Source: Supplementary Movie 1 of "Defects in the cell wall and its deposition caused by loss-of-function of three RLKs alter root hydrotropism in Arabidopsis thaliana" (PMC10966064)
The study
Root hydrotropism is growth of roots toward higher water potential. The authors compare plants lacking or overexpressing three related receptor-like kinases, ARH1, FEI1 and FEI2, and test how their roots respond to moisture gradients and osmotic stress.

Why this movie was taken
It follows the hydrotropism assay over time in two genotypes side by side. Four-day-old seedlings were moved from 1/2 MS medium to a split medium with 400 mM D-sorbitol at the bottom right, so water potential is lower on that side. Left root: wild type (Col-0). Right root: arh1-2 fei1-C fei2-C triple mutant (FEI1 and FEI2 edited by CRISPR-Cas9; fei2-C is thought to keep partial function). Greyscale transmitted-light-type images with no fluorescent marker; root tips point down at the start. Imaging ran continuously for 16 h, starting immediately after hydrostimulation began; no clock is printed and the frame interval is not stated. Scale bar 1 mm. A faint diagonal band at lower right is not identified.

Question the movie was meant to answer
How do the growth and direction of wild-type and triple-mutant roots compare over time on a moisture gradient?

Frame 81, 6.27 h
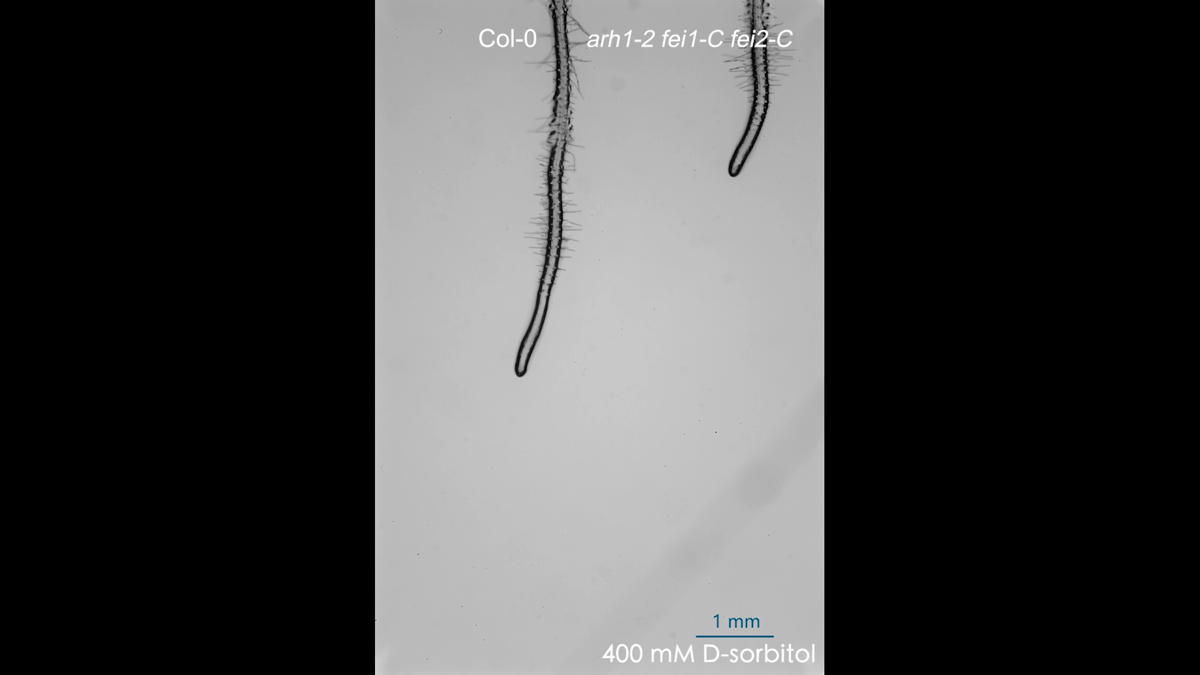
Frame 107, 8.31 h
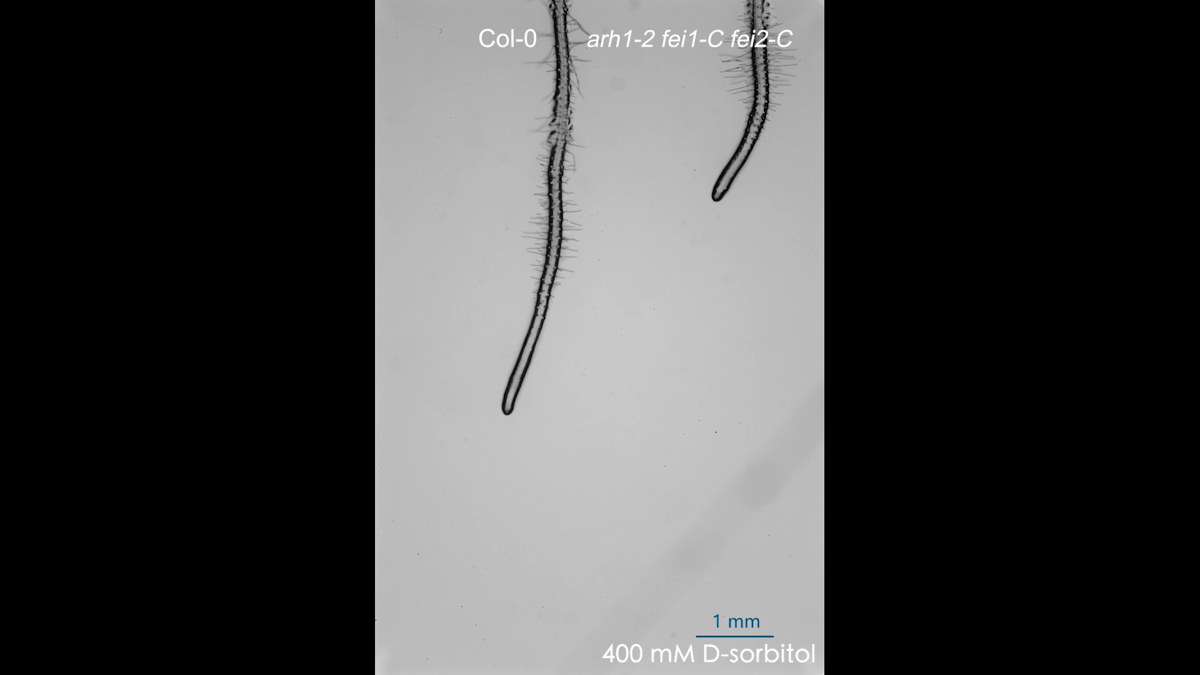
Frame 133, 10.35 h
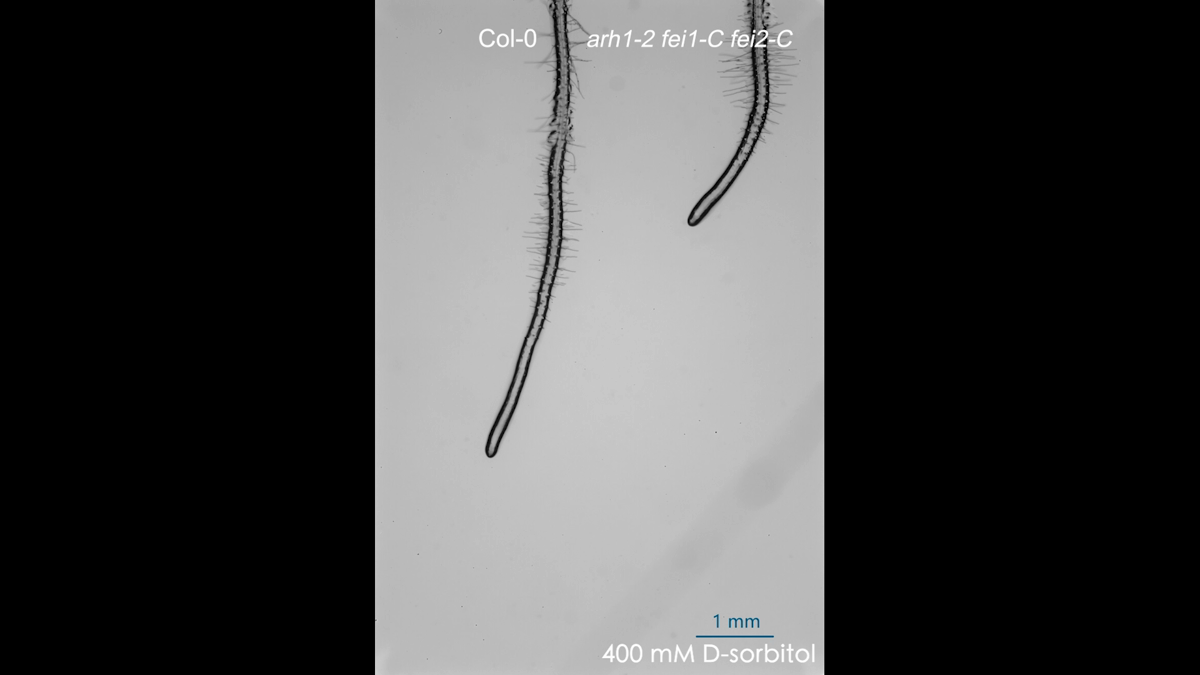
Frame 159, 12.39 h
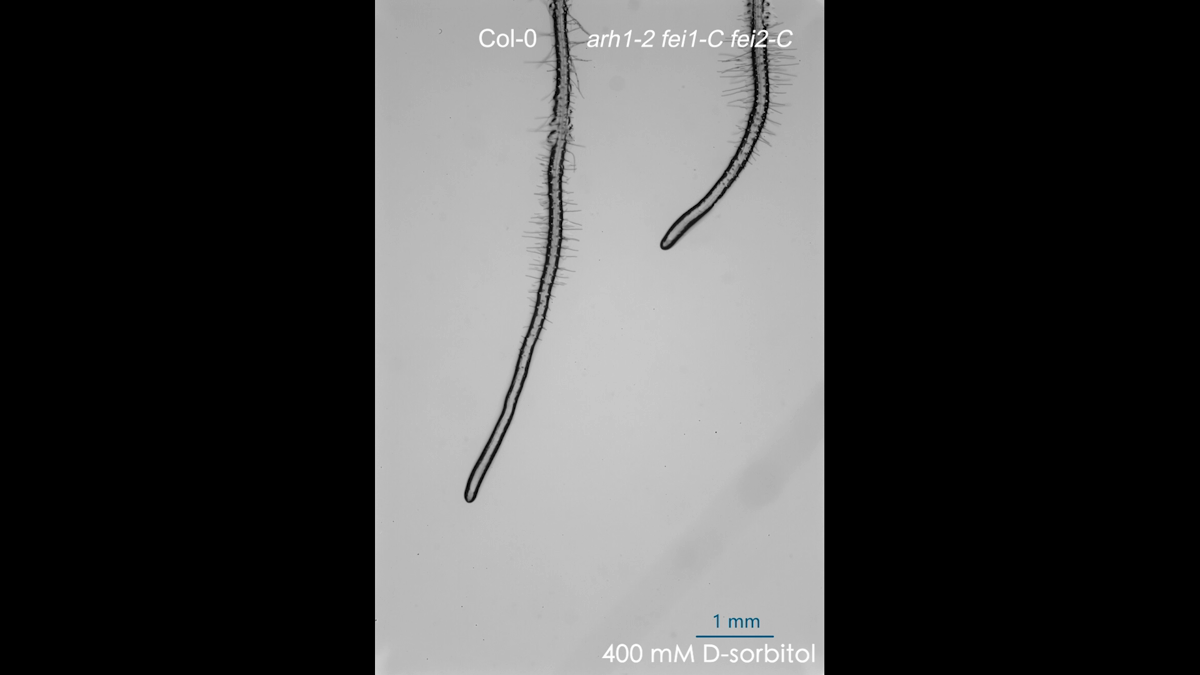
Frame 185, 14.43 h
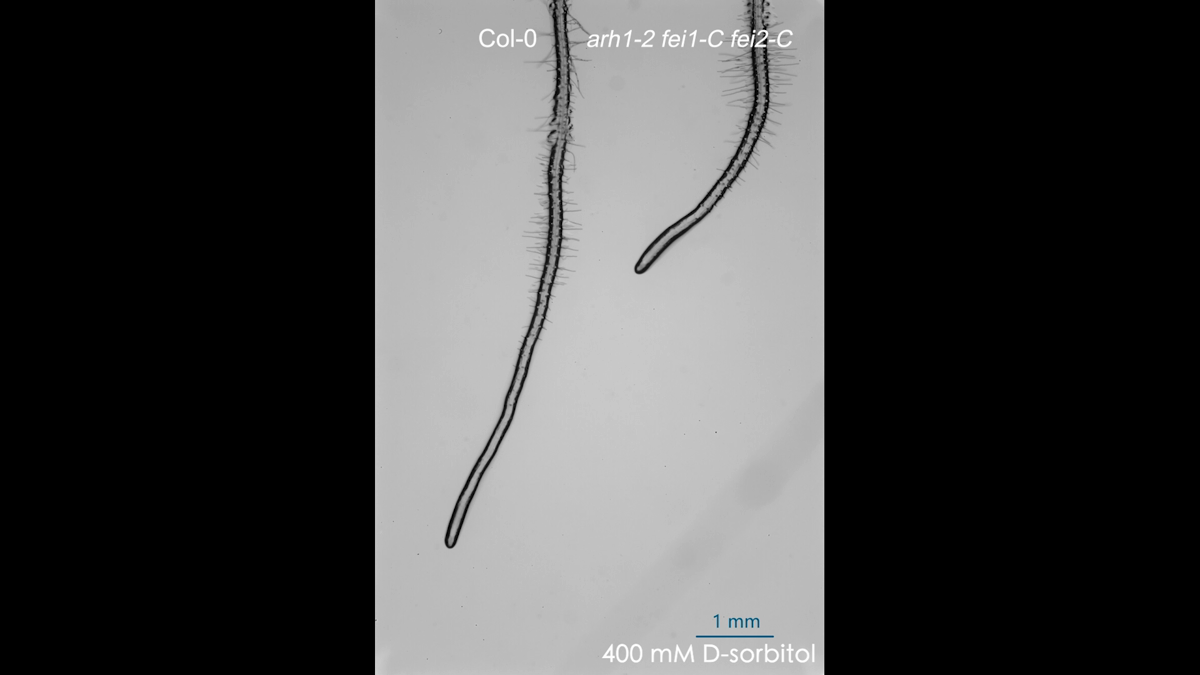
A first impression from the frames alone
The mutant settles on a path nearly parallel to the diagonal band, as if following a contour of equal water potential, while the wild type cuts across it. Seen in frames: the faint band runs down and left at about 41° from vertical (my estimate from the contact sheets). The mutant's path reaches 30-35° by 6-8 h, peaks near 50°, and eases back to about 38°. Its tip therefore stays roughly 2.8-3.1 mm from the band for all 16 h. The wild-type tip closes from about 3.7 to 2.2 mm. Inference: if the band is the edge of the sorbitol agar, or parallel to it, the mutant grows roughly along a line of equal water potential and never approaches the dry side. Its overshoot to 50° and return would fit regulation around a set direction. This recasts 'more bending' as avoiding any further fall in water potential. A chance balance of gravity and hydrotropism near 40° would look the same in one root.

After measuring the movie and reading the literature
Mutant root runs alongside the dry-side border
In this movie the one mutant root bends until it runs alongside the presumed border of the dry (sorbitol) gel at a nearly constant distance while the one normal root keeps closing in, but the paper's other figures suggest that this is where water-seeking and gravity happened to balance, not a root following a line of equal water.

The deciding experiment, changing the border's angle, is absent from the paper's available material, and the gradient was not measured. What follows is one mutant and one wild-type track plus the paper's own figures.

A root beside a drier gel is pulled two ways: gravity draws it down and the moisture gradient pushes it away. The first reader noticed that the triple-mutant root runs alongside the faint diagonal band and proposed that it follows a line of equal water potential.

The observation holds, for 1 of 1 mutant root and 0 of 1 wild type. The band lies at 42.9° from vertical. From 6 to 16 h the mutant's direction is 43.0° and its distance from the band changes by 7 µm net (SD 35 µm). Before that it closes from 3.25 to about 2.9 mm, so constancy for all 16 h is too strong. The wild type goes from 3.69 to 2.01 mm. Changing the threshold, the tip definition or the band angle does not remove the contrast.

The band is very probably the gel border, by its position and angle, but it is never labelled.

The equal-water-potential reading is not supported. Sorbitol spreads, so contours move outward. With an assumed diffusion coefficient, the level at the mutant tip more than doubles between 2 and 16 h although its distance hardly changes. Mutants also cross contours: at 100 mM, 4 of 4 pictured roots grow at 10-21° against a 37° border, and at 400 mM most of 72 roots sit below 35°.

A looser reading, steering by the border's direction, has some support. The four-replicate mean levels at about 45° and eases to 42°, and 4 photographed mutants average 33.5° beside a 35.4° border. Against it, bending climbs with dose from about 6° to 33°, and the border is no ceiling: 4 of 4 pectinase-treated and 4 of 4 gso1 gso2 roots bend past it at 800 mM (hand-read). Those are different plants, so the evidence is indirect. Model fits cannot separate the readings on one root.

The favoured explanation, inferred and not shown, is a balance between gravity and a stronger moisture response that lands near the border angle at this dose. The source paper reports and plots the stronger bending; gravity opposing hydrotropism is established (PMC12107133). Only the distance trace is new. The late wild-type turn is not reproduced in the replicate mean and remains unexplained.

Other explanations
A. Literal following of an equal-water-potential contour (about 3%). For: distance held within 35 µm SD after 6 h. Against: sorbitol keeps diffusing, so fixed distance is not fixed water potential. With assumed D of 7e-10 m²/s the calculated level at the mutant tip rises from 66 to 149 mM between 2 and 16 h, and the contour met at 4 h would lie 5.9 mm from the border at 16 h while the tip is at 2.9 mm; with 3e-10 the tip value rises from 28 to 124 mM. Calculated, not measured; assumes the band is the border.

B. Steering by the border direction, or a stand-off distance held by feedback (about 8%). For: four-replicate plateau near 45°; 4 near-parallel roots in Fig. 1f; overshoot and return, seen in one root. Against: dose series, 100 mM roots crossing, roots of other genotypes and treatments well past the border direction. Fig. 1g has a steeper border (41.2°) and twice the dose, yet 4 mutants average about 33°, although 800 mM also damages mutant tips.

C. Slower growth of this mutant root: a contributor only. Its path is 25% shorter, but its 6-16 h direction is 43° against 19°. Fig. S6b shows similar mean growth.

D. The band is not the border (about 10%, independent of A-C). For: never labelled. Against: next to the sorbitol label, straight edges, bubble-like blobs, angle close to the diagonal borders in Fig. 1e-g (35-41°), tip distance like that in this group's slide assay (2-3 mm, PMC6951336).

E. Weaker gravitropism in the mutant (under 5%). Movie 2 (one root each) and Fig. S6c show similar turning.

F. Fading gradient causing the late easing of both roots toward vertical: possible, calculated only (28.6 to 16.9 mM/mm at the mutant tip, 4 to 16 h). The replicate wild-type mean does not turn back by 16 h, which speaks against it as a general effect.

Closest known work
Nearest: PMC10966064 (source, opened): same genotype and assay; plots the angle time course and dose response. Left as new: only the tip-to-border distance trace of one root pair.
PMC12107133 (opened, passages): split-agar sorbitol; clinorotation raises hydrotropic bending and pin mutants bend more. Same: balance of hydrotropism and gravitropism. Differs: not these kinases, no distance tracking.
PMC5047658 (opened, passages): halotropism; angle from gravity falls from 24 to 48 h, attributed to strengthening gravitropism. Same: bending from a solute border, then return toward gravity. Differs: salt, slower.
PMC6951336 (opened, passages): same group's assay; tips 2-3 mm from the border on slides. Differs: cytokinin.
PMC7082378 (opened, passages): review; gravitropism interferes with hydrotropism.
PMC10025266 (opened, passages): diagonal split-agar protocol; plates to be used within 6 h because of diffusion.
Seven searches returned no title or abstract on roots tracking an equal-water-potential contour; open titles and abstracts only.

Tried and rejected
First tip tracker broke the root walls and jumped; discarded. Unguided band-edge search caught the frame edge; replaced by guided fits. A similar tracker on Movie 2 recovered the gravity turn in both genotypes, apart from one bad initial wild-type point. Threshold, tip definition and band angle varied: the contrast stands. Slower growth as the sole cause: rejected. Separating force balance from border-steering by fitting: not possible on one root; all models miss the late wild-type turn. The idea that the border direction is a general ceiling on bending: rejected by Fig. 6.

